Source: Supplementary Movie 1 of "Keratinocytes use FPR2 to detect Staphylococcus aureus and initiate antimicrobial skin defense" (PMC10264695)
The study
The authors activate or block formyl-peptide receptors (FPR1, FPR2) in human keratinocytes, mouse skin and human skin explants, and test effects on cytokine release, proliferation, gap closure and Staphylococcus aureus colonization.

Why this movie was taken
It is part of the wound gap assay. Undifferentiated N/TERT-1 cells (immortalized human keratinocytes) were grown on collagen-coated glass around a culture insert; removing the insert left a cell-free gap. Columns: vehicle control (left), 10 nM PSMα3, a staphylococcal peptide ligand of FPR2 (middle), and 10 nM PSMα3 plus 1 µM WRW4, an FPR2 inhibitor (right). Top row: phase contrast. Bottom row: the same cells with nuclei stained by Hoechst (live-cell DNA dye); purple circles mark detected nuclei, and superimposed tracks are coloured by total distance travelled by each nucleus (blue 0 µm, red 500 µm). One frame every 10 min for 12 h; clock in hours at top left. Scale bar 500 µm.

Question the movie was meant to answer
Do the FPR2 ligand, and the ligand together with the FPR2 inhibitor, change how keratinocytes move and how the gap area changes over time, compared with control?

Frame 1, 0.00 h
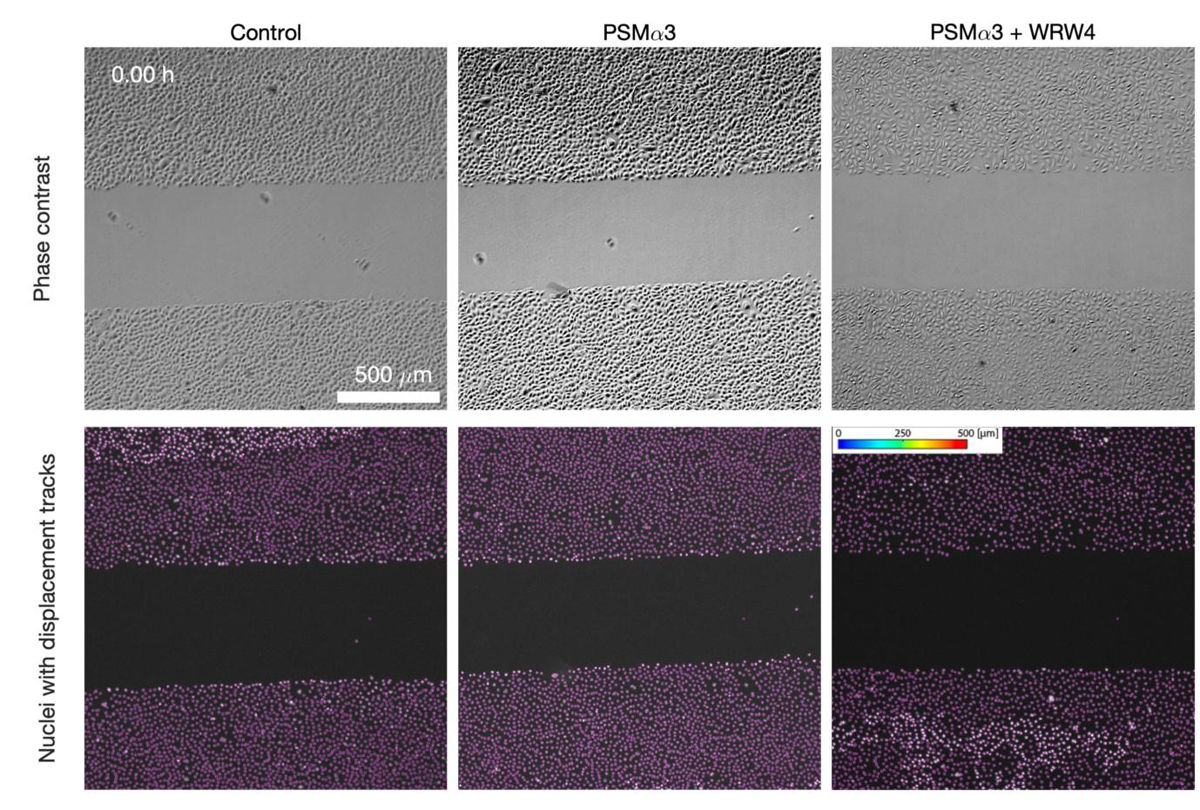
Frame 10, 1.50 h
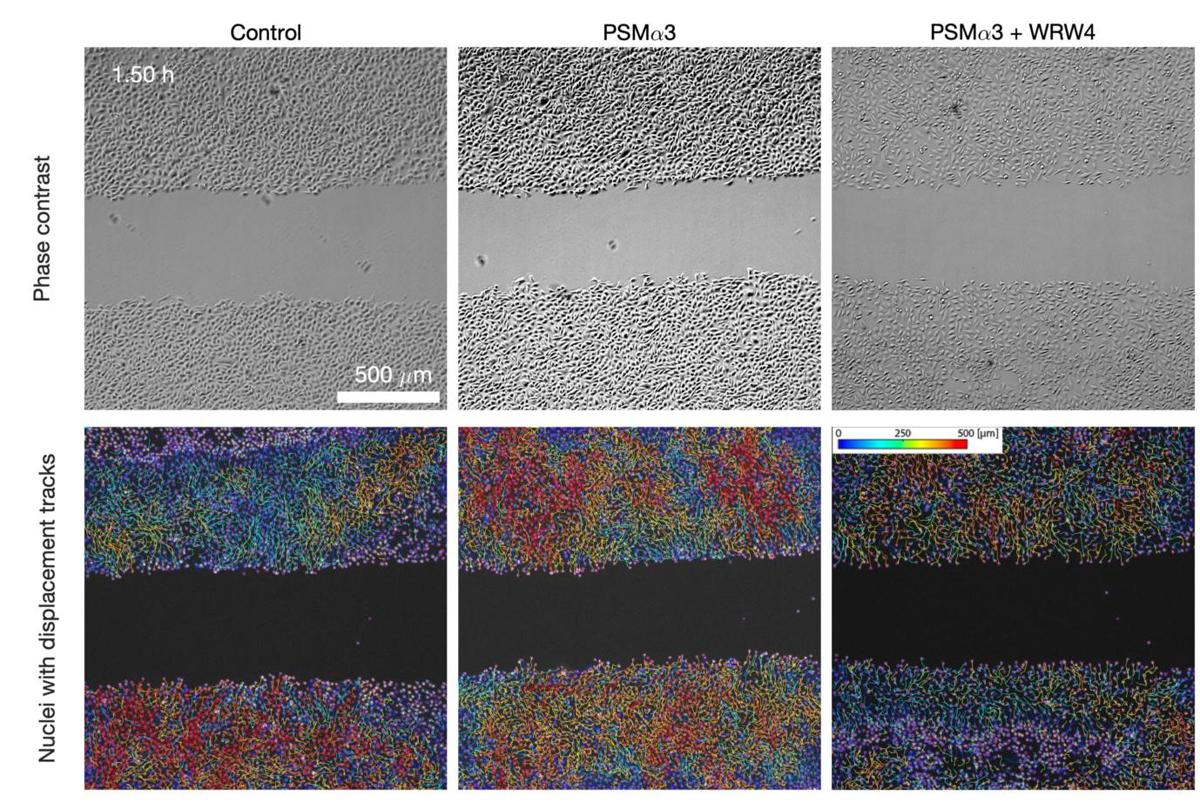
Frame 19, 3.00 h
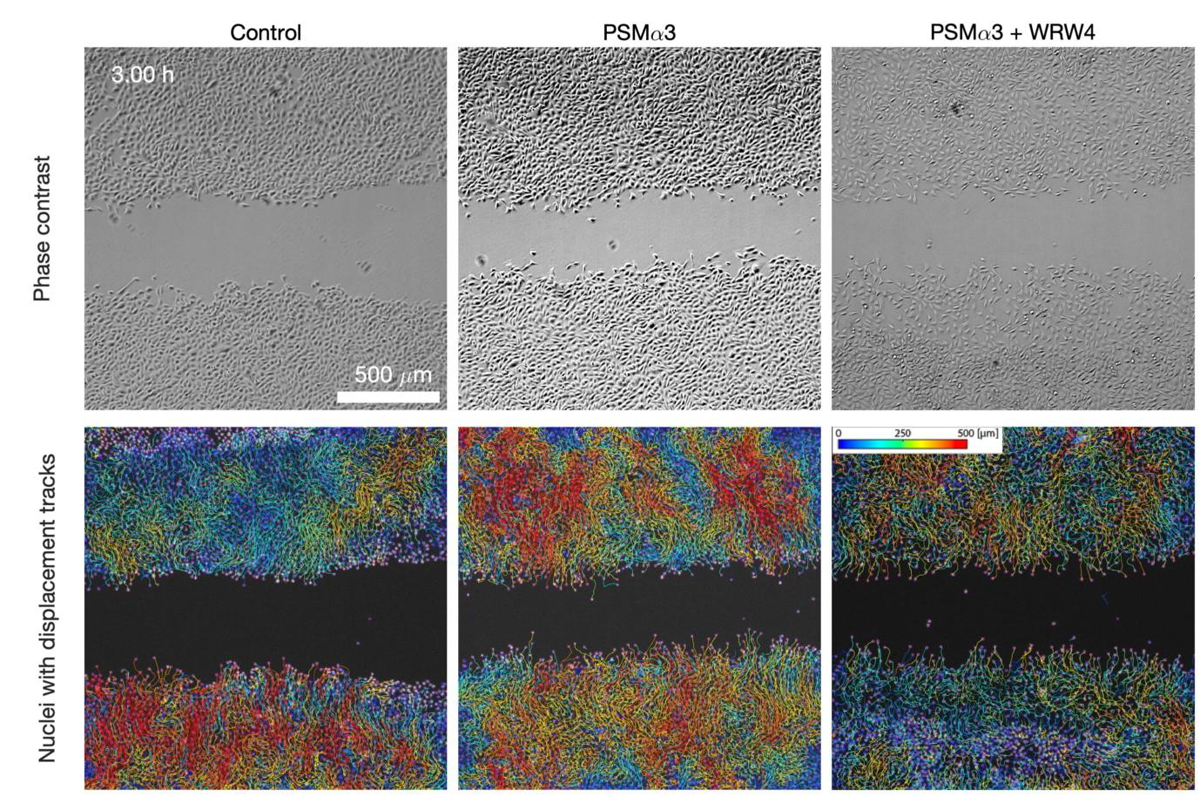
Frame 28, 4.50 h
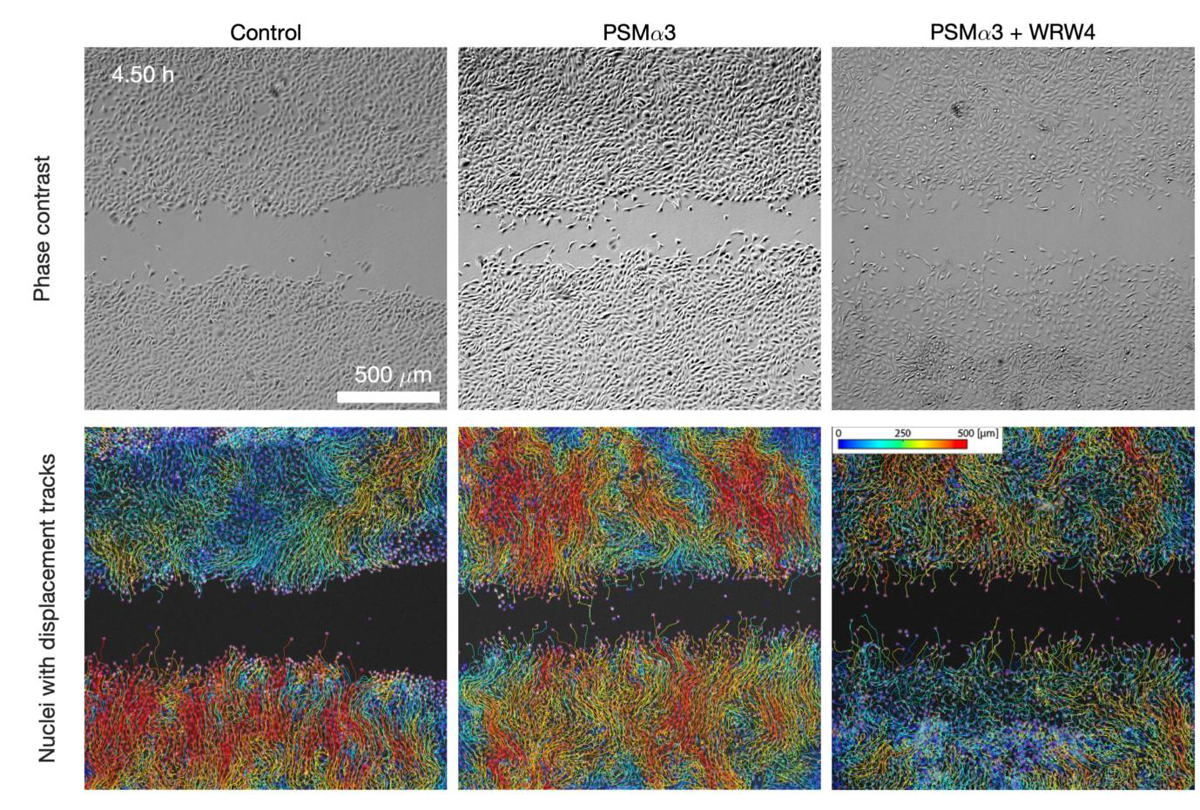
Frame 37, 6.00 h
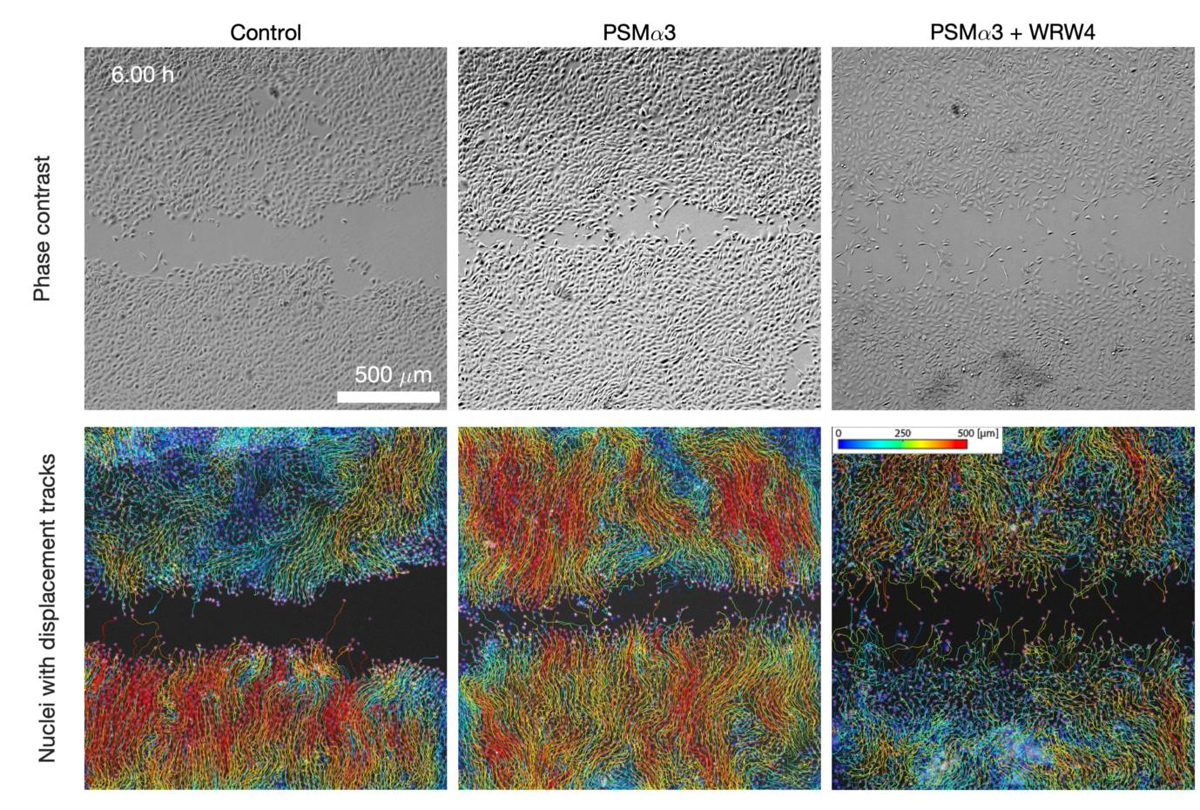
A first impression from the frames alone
A Hoechst-bright crowded band behind the margin marks the slow sheet in two wells, regardless of treatment. Seen: at 0 h, before any migration, two of the six sheets carry a band of bright, crowded nuclei far from the gap: one control sheet and one WRW4 sheet. These two also carry the most short-distance track colours. The earlier notes measured the control one at about 7-10 µm/h toward the gap, against about 34 µm/h for its partner. Neither PSMα3 sheet shows an obvious band at 0 h. Inference: overlying, dying or piled cells may load the sheet, crowd it or release factors that disturb alignment. They may also only mark uneven seeding. If so, the closure order could partly reflect which wells had such a band rather than FPR2 state. Caveat: tracking may break more often in crowded bright nuclei and bias the colours toward short distance.

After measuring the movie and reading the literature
Bright-stained patches shrink and hold sheet interiors back
In two of six skin-cell sheets, a band of brightly stained cells far behind the wound edge draws together in the first hours while the cells in front of it drift away from the wound, so the sheet's interior lags although its edge keeps pace for about four hours.

What the bright cells are, and whether they actively contract, cannot be tested in this movie; replicate wells, a dead-cell dye and z-sections are missing. Everything below rests on 2 banded sheets of 6.

Two sheets do start with a band of Hoechst-bright nuclei far behind the margin: upper control and lower PSMα3+WRW4. One is vehicle and each partner sheet lacks a band, so treatment alone does not make it. The first reader called the bands crowded; nuclear density is the same inside and outside in both.

The slow interior is not a tracking fault. Optical flow on phase contrast gives 6 and 3 µm/h toward the gap at 0.5-3 h in the banded sheets, against 19-38 in the other four. The WRW4 sheet then matches its partner; the control sheet lags to about 6 h.

What the stills did not show is that the sheet converges on the bands in those first hours (-0.17 and -0.21 per hour). Laying the same masks over the four unbanded sheets at 248 positions never gave as much (0 of 248 for each). Cells between band and margin spread apart and drift away from the gap, and the WRW4 band then condenses into a dark clump. Against this, shifting the control mask sideways within its own sheet put the true place only 12th of 91 (the WRW4 mask was first), the control band is cut by the field edge, and one sheet without a band, PSMα3 lower, also has backward patches. I read a shrinking patch that tugs on its neighbours: seen is the convergence, inferred are active force and cause.

The larger claim, that bands set closure order, came out against. To 4 h the banded edges advanced about as far as their partners' (114 against 109 µm; 139 against 153), and both were faster in band columns than in band-free ones, as were the unbanded partners in those same columns. Mean speed differs from edge advance: at 0.5-3 h the unbanded control sheet moved at 40 µm/h, its banded partner at 29, both PSMα3 sheets at 32. In this one field the banded sheet lowers the control mean; the paper's three-experiment average was not re-measured.

The paper does not mention bands in the passages read, and Figure 3, seen in all its imaging panels, shows the clump uncommented. Contractile sites that move keratinocyte monolayers are known (PMC9371707). Left as new is a bright patch visible at time zero marking such a site in a gap assay, in two sheets.

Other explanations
1) Broken tracking in bright nuclei. For: short blue tracks there. Against: flow without tracks shows the same lag and reversal. 5% as sole cause. 
2) Crowding or jamming. Against: density not raised in 0 of 2 bands. 5%. 
3) Dead, damaged or overlying cells clumping on a normal sheet. For: bright Hoechst, dark clumps that later fade. Against: non-bright cells in front also stretch and retreat, and density is not raised. 15% as passive bystander; damaged cells that pull together are part of the best explanation. 
4) Uneven staining only (10 min dye, then insert removal and two washes). Against: the W-lo mask predicts later convergence. 5%. 
5) Compaction before 0 h makes nuclei bright, so brightness is a result. Not testable. 
6) FPR2 state as cause of the bands. Against: one in vehicle, one in PSMα3+WRW4, and each partner sheet in the same well has none; but with 3 wells an effect of treatment on band frequency cannot be judged. 
7) Ordinary retrograde swirls in a sheet with a slow rear. For: PSMα3-lo shows 19% retrograde tiles with few bright nuclei. 10%. 
8) Stage drift. Against: static debris moved ~3 px or less in 12 h.

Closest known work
Nearest: PMC9371707 (opened, passages). HaCaT keratinocyte monolayers amplify pre-existing contractile sites after serum stimulation and are displaced en masse. Same: local contractile sites pulling a keratinocyte sheet. Left as new: a bright-Hoechst patch visible at time zero marks the converging site in a gap assay, and interior motion lags while the edge does not. Contractility itself is measured there, only inferred here. 
PMC3167843 (opened, passages): sheet retracts away from a fresh wound over 100 µm, by PIV, showing tension. Differs: minutes after denudation and centred on the edge. 
PMC10514857 (opened, passages): seeding density and scratch width as sources of scratch-assay variation. Differs: no patches. 
PMC11468280 (opened, passages): Hoechst dose and light limits in live imaging; no bands. 
PMC10264695: source paper (opened). 
Not opened, abstract opening only: PMC6131553 (collective migration in keratinocyte sheets without wounds), PMC13469578 (spontaneous holes in MDCK monolayers).

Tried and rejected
Windowed cross-correlation under-read a 1.4 px shift as 1.15 and was replaced. Optical flow has its own errors: one of eight test components was wrong by 2-fold scale or more and one by 20%. 
First scale bar and bright-nucleus threshold were wrong and redone; the first fractions (20%, 28%) included border detections and are replaced by a check. 
Crowding: rejected. Edge slowed by the band: rejected to 4 h; later automatic fronts unreliable because cells scatter into the gap. 
Hole area: W-lo values after 4 h include gap fragments; unbanded sheets also show small holes (PSMα3-lo 10,268 µm2 at 6 h, C-up 7,548), so holes are not evidence. 
Tile p values ignore spatial correlation; replaced by mask transplantation. That test crosses sheets; within C-up the sideways shift test was not significant (12 of 91). 
Third band in PSMα3-lo: scattered bright nuclei near its lower border (12 in the strip) and retrograde tiles nearby, but those tiles have 0-17% bright nuclei and mostly expand; rejected as an instance. 
W-up has a small bright patch at its top edge with only 1 retrograde tile, a weak counter-case.

